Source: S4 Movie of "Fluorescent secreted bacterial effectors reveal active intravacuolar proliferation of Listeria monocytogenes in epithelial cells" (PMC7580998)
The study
The authors tag proteins secreted by the bacterium Listeria monocytogenes with FAST, a small tag that fluoresces when it binds a dye supplied in the medium, and film infection of human epithelial cells live.

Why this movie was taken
Most experiments used strain LL195; this one uses the reference strain EGD-e for comparison. LoVo cells (human colon adenocarcinoma) are infected with EGD-e expressing mCherry (marks bacteria) and LLO-FAST (the secreted pore-forming toxin listeriolysin O, tagged). SiR-actin (purple) labels host actin. The movie caption gives FAST as orange and mCherry as cyan, but the matching still figure gives LLO-FAST as cyan and mCherry as orange; the rod-shaped orange objects in the frames fit the latter. Gentamicin in the medium kills extracellular bacteria. Single panel, spinning disk confocal; 14 frames, printed clock 150 to 540 min (about 30 min apart), apparently time post-infection. Scale bar 5 µm.

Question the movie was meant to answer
Over several hours of infection with this strain, where are the bacteria and the LLO-FAST signal, and how do their number, arrangement and overlap change, if at all?

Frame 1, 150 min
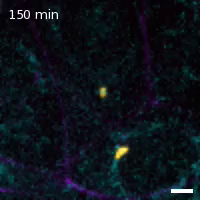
Listeria enters epithelial cells inside a membrane vacuole. Secreted listeriolysin O (LLO) normally perforates that vacuole, the bacterium reaches the cytosol and divides, and its surface protein ActA then recruits host actin for movement and spread into neighbouring cells. In other work, LLO that reaches the cytosol is kept scarce by limited synthesis and rapid turnover, which spares the host cell. Tagging LLO with FAST lets the movie ask whether the toxin stays with the bacteria, collects in a compartment around them or disperses as infection proceeds.

At 150 min the infection is sparse. Cortical actin faintly outlines adjoining LoVo cells, and two mCherry-positive bodies lie away from these borders, probably inside cells, since gentamicin kills bacteria left outside. The smaller, about 2.5 µm long, fits a single bacterium; the larger, angled one may be two touching or dividing bacteria. LLO-FAST overlaps both, consistent with toxin within the bacteria or held close around them, with no distinct toxin-filled compartment extending beyond them. The weak, strand-like signal through the host cytoplasm is probably dye background rather than released toxin. Neither body has an evident actin coat or tail, but that alone cannot tell whether they are still in vacuoles or newly in the cytosol.

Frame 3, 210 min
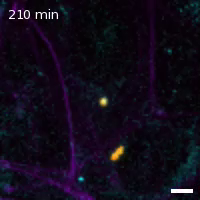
The two infection sites are beginning to differ in how much toxin they hold, with no clear gain in bacterial number. The larger body stays about 4 µm long but shows a waist by 210 min, which supports the earlier reading of two bacteria end to end or one dividing. Its LLO-FAST falls to roughly half its starting level over both steps while its mCherry stays constant, so the toxin signal itself is being lost. Secreted toxin may be escaping or being degraded, as expected after vacuole rupture, or the bacteria may be making less. The smaller body keeps its LLO-FAST, which argues against general dye fading, and becomes rounder, perhaps a bacterium in a tight vacuole or one turned end-on.

Neither gains an actin coat or tail, and the smaller one shifts only about as much as the neighbouring cell junction, so active motility is not evident. A FAST-channel spot without mCherry appears near a cell junction by 180 min and persists. It could be toxin separated from bacteria or a dye-accumulating vesicle. The diffuse cytoplasmic signal fades, which fits dye background better than accumulating toxin.

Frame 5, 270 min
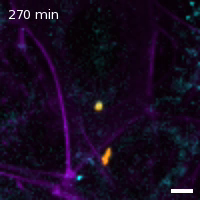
The bacteria persist but still do not multiply, two hours into the movie. The larger body stays about 4 µm long with its waist and has not separated. Listeria growing in epithelial cytosol doubles in about 80 minutes (PMC11838505), so this stasis weakens my suggestion that the larger body's falling LLO-FAST reflected vacuole escape. Both bodies may instead be confined in vacuoles or slow to resume growth, though no vacuole marker is present to decide.

The larger body keeps losing toxin signal, down to about a third of its 150 min level by 270 min, with mCherry unchanged; reduced LLO synthesis or continued breakdown without replacement could explain this. The smaller body's signal rises at 240 min and slips back, giving no clear trend. Cortical actin becomes clearer at borders converging beside the larger body, but forms no coat or comet tail. That body turns and drifts 2–3 µm, about as far as a nearby junction, so host-cell movement could carry it.

The mCherry-free FAST spot stays by its junction. Similar spots elsewhere and patchy haze in neighbouring cells, while the overall background keeps fading, favour dye-filled vesicles over released toxin.

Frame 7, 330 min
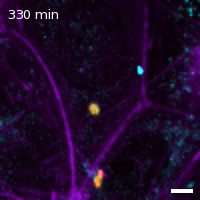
The smaller infection site is now growing as a rounded unit: the body widens from about 1.9 to 2.4 µm on average, roughly doubling in volume if it is a sphere, becomes mottled, and LLO-FAST still fills the same outline as mCherry. Its total mCherry rises by almost half, so a focus change alone is unlikely. The likely reading is that bacteria have begun dividing in a confined space, probably a vacuole that retains secreted toxin. Listeria can replicate inside vacuoles of epithelial cells almost as fast as in cytosol, with a generation time near 100 minutes, unlike the very slow growth in spacious vacuoles of macrophages (PMC8746789). Individual bacteria are not resolved, however.

The larger body stays near 4 µm long and low in toxin signal, but by 330 min SiR-actin overlaps its end away from the junction corner. This could be early ActA-driven actin recruitment after escape, or cortical actin lying across it. No comet tail has formed, and its roughly 5 µm shift matches that of the nearby junction.

The earlier mCherry-free FAST spot is lost by 330 min, another persists beside a lateral border from 300 min, and a rounded one about 3 µm wide shows in a neighbouring cell only at 300 min; such turnover fits host vesicles better than stable toxin deposits.

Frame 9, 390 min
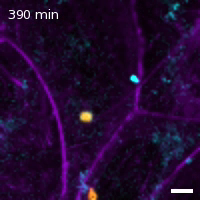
The smaller site keeps gaining contents without spreading. The body is little wider at 360 min than at 330 min and reaches about 2.6 µm by 390 min, so its widening has slowed rather than stopped, while its total mCherry and LLO-FAST each rise by about a third. Its mottling gives way to a brighter, more even fill, with FAST reaching at most a thin rim past the bacterial signal. Probably bacteria are dividing and packing together while toxin builds up with them in a tight compartment, though a focus change could contribute. The body moves in step with the adjoining junction, so the bacteria appear to be carried by the host cell.

SiR-actin no longer overlaps the larger body by 360 min, which makes my suggestion of early ActA recruitment less likely. That body, now dark-centred, perhaps two bacteria side by side, shifts about 2 µm relative to the border by then, without a tail; actin-propelled Listeria typically covers micrometres per minute. It then begins leaving the field, so division there is hard to judge.

The mCherry-free FAST spot persists and travels with its border.

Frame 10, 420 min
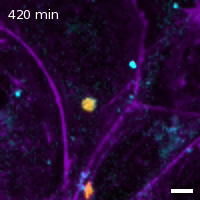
The smaller infection site is expanding faster, still as one rounded unit. The body grows from about 2.6 to 3.1 µm across, roughly 40% in area, and mCherry and LLO-FAST rise together. This supports bacterial division inside a compartment that retains toxin. LLO-FAST reaches 0.1–0.2 µm past the mCherry outline, as toxin in a narrow space or on a membrane around the bacteria might, but this is near the optical limit; its paler edge on one side reflects a small offset between channels present since the start. Individual bacteria remain unresolved, and focus could still contribute. The body shifts about 2 µm relative to the nearby junction, without an actin coat or tail, so slow vesicle transport or cell deformation is likelier than ActA-driven motility.

The larger body is fully back in view: it is still about 4 µm long, low in toxin signal and has not multiplied. SiR-actin overlaps it again where it lies against a thickened, actin-rich border, so passing cortical actin explains the overlap better than ActA recruitment.

More mCherry-free FAST spots appear, including in cells with no visible bacteria, again favouring dye-accumulating host vesicles.

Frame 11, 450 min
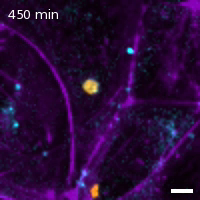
The bacterial compartment at the smaller infection site keeps enlarging as a single rounded unit: the body widens from about 3.1 to 3.4 µm, roughly a fifth more area in 30 minutes, and its total mCherry rises by about a sixth. A second consecutive gain in both makes a focus artefact less likely and favours continuing division in a toxin-retaining vacuole, at a pace that is not slow for Listeria in epithelial cells. mCherry and LLO-FAST still fill nearly the same outline, now mottled as packed bacteria might appear, though single cells remain unresolved.

The compartment also moves about 3.5 µm relative to the nearby three-way junction, without an actin coat or tail. The mCherry-free FAST spot in the same host cell slides about 3 µm along its border in the same direction, so cytoplasmic flow or cell deformation probably carries both.

The larger body shortens to about 3.3 µm and stays low in LLO-FAST; it may have tilted, and it has not multiplied.

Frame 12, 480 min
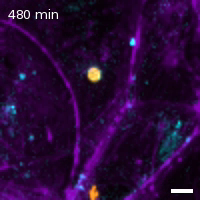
The bacterial compartment does not enlarge further this interval. It rounds up and measures about 3.2 µm across, slightly less than at 450 min, while its total mCherry holds at the 450 min level and LLO-FAST rises by about a tenth. The contents gained by 450 min are therefore kept, and the small loss of width is probably a change of shape or focal plane; further division could be hidden because mCherry is near the top of its display range. mCherry and LLO-FAST stay bright and matched, with no toxin spreading into the surrounding cytoplasm and no bacteria breaking out, so a toxin-retaining vacuole remains the likeliest reading.

The compartment moves about 3.5 µm away from the three-way junction, still without an actin coat or tail. The mCherry-free FAST spot in the same cell slides about 2 µm the same way, while the neighbouring cell's curved border pushes in by 1–1.5 µm. This supports host-cell deformation carrying both.

The larger body, now irregular and touching the field edge, stays low in LLO-FAST. FAST signal clusters in a bacteria-free cell, consistent with dye-holding host vesicles.

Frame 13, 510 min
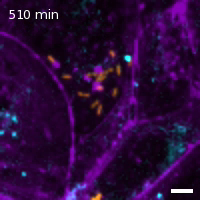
The toxin-retaining compartment has opened within this 30-minute interval, releasing its bacteria into the host cytoplasm. The bright sphere is gone; roughly a dozen separate mCherry rods, most about 2 µm long, cluster around its former site and scatter up to about 10 µm away. One or two founders could not make this many in 30 minutes, so most must have been packed inside already, which confirms division within the compartment.

LLO-FAST relative to mCherry falls to about a third of its level in the sphere, with no matching rise in the cytoplasm. Released toxin was probably diluted and degraded, as expected for cytosolic LLO. Nothing here reports the cause of rupture; for similar epithelial vacuoles, both accumulated LLO and mechanical force from crowded bacteria have been proposed (PMC12421892).

Several rounded SiR-actin clumps, 1–2 µm across and not there before, lie beside central bacteria and at one end of a rod near the curved border. They could be early ActA-driven recruitment or actin gathering on vacuole remnants; clumps in an adjoining cell with no visible bacteria show that not all such actin needs Listeria. No long comet tails are evident, so motility is unproven. The larger body at the field edge remains compact.

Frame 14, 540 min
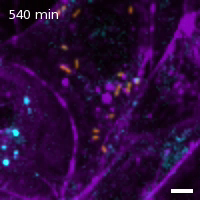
The freed bacteria are dispersing through the host cytosol, which fits continued life outside the vacuole. Some rods now lie about 20 µm from the former compartment, up from about 10 µm at 510 min. The host cell shifted by only a few micrometres and the rods went in several directions, so drift alone does not explain this. About 14 are visible, much as before, so spread rather than division dominates, though rods may have left the focal plane.

SiR-actin lies against several rods, consistent with ActA-driven motility, but there are no long comet tails. Several rounded actin clumps up to about 2 µm keep their arrangement near the release site while bacteria that lay beside them have gone. They are therefore not tails carried by those rods, and fit actin on vacuole remnants, clouds left behind by departing bacteria, or shells around bacteria out of focus.

LLO-FAST stays weak on the rods, as expected if cytosolic toxin is scarce. The FAST spot at the border, which a rod already touched at 510 min, has dimmed and now overlaps mCherry, perhaps by chance. A few rods reach cell borders, but none has clearly crossed. The larger body has left view.

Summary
Listeria enters epithelial cells in a vacuole that secreted LLO normally perforates, freeing bacteria to grow and recruit actin through ActA. Here, one site instead kept its toxin for hours. From 150 to 270 min it stayed a compact, LLO-FAST-positive body about 2–2.5 µm long. It then swelled as a rounded unit to about 3.1–3.4 µm by 420–480 min, its mCherry and LLO-FAST rising together and filling nearly the same outline. Bacteria were probably dividing in a vacuole; if the body was a sphere filled with bacteria, its volume doubled about every 1.5 hours, comparable to the 80 minutes measured in epithelial cytosol (PMC11838505) and the 102 minutes reported for epithelial vacuoles (PMC8746789). By 510 min the sphere had been replaced by about a dozen mCherry rods with little LLO-FAST, consistent with rupture and with toxin dilution and turnover. By 540 min about 14 rods had spread up to 20 µm, some beside SiR-actin but without long comet tails. A second body lost about two-thirds of its LLO-FAST between 150 and 270 min at constant mCherry, never visibly multiplied and was gone from view by 540 min.

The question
The movie answers partly. It clearly shows the change in arrangement: mCherry and LLO-FAST overlap in one rounded, growing body (270–480 min), then the bacteria disperse singly with weak LLO-FAST (510–540 min). Resolved number rises from one or two to about 14, but division inside the body is inferred because single bacteria could not be counted there. Toxin rises in step with bacteria and from 360 min extends only 0.1–0.2 µm past them, so bacterial and surrounding toxin cannot be separated. A vacuole is likely but unproven here without a membrane marker; in the companion movie with a cytosolic wall-binding probe, similar spheres stay unlabelled while scattered rods gain label, which supports it. The 30-minute interval misses rupture. Strain LL195, in its own movie, shows similar LLO-FAST-rich spheres that later disappear, but one productive site cannot show how common this is for EGD-e.

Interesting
1. The two sites had different fates. The body that lost its toxin signal stayed about 3–4 µm long while the toxin-rich one multiplied. LLO might help make a growth-permissive vacuole, or the poor body might be damaged. Low confidence, with two sites; track many sites with viability and LAMP1 reporters.

2. Rounded actin clumps, up to about 2 µm, appeared at release and kept their arrangement at 540 min after nearby bacteria had left. They could be host actin on ruptured membrane, clouds shed by bacteria, or shells around out-of-focus bacteria; similar clumps in an adjoining cell without visible bacteria also allow a host origin. Their presence is clear, their identity uncertain; image z-stacks with galectin-3 and compare an ActA mutant.

3. Bright FAST spots without mCherry built up in a neighbouring cell with no visible bacteria, and were prominent at 540 min. FAST-channel puncta also form in the companion infection with bacteria carrying mCherry but no FAST, so dye-holding host vesicles are likelier than transferred toxin, with moderate confidence; a lysosome marker in uninfected, dye-treated cells over the same hours would test this.

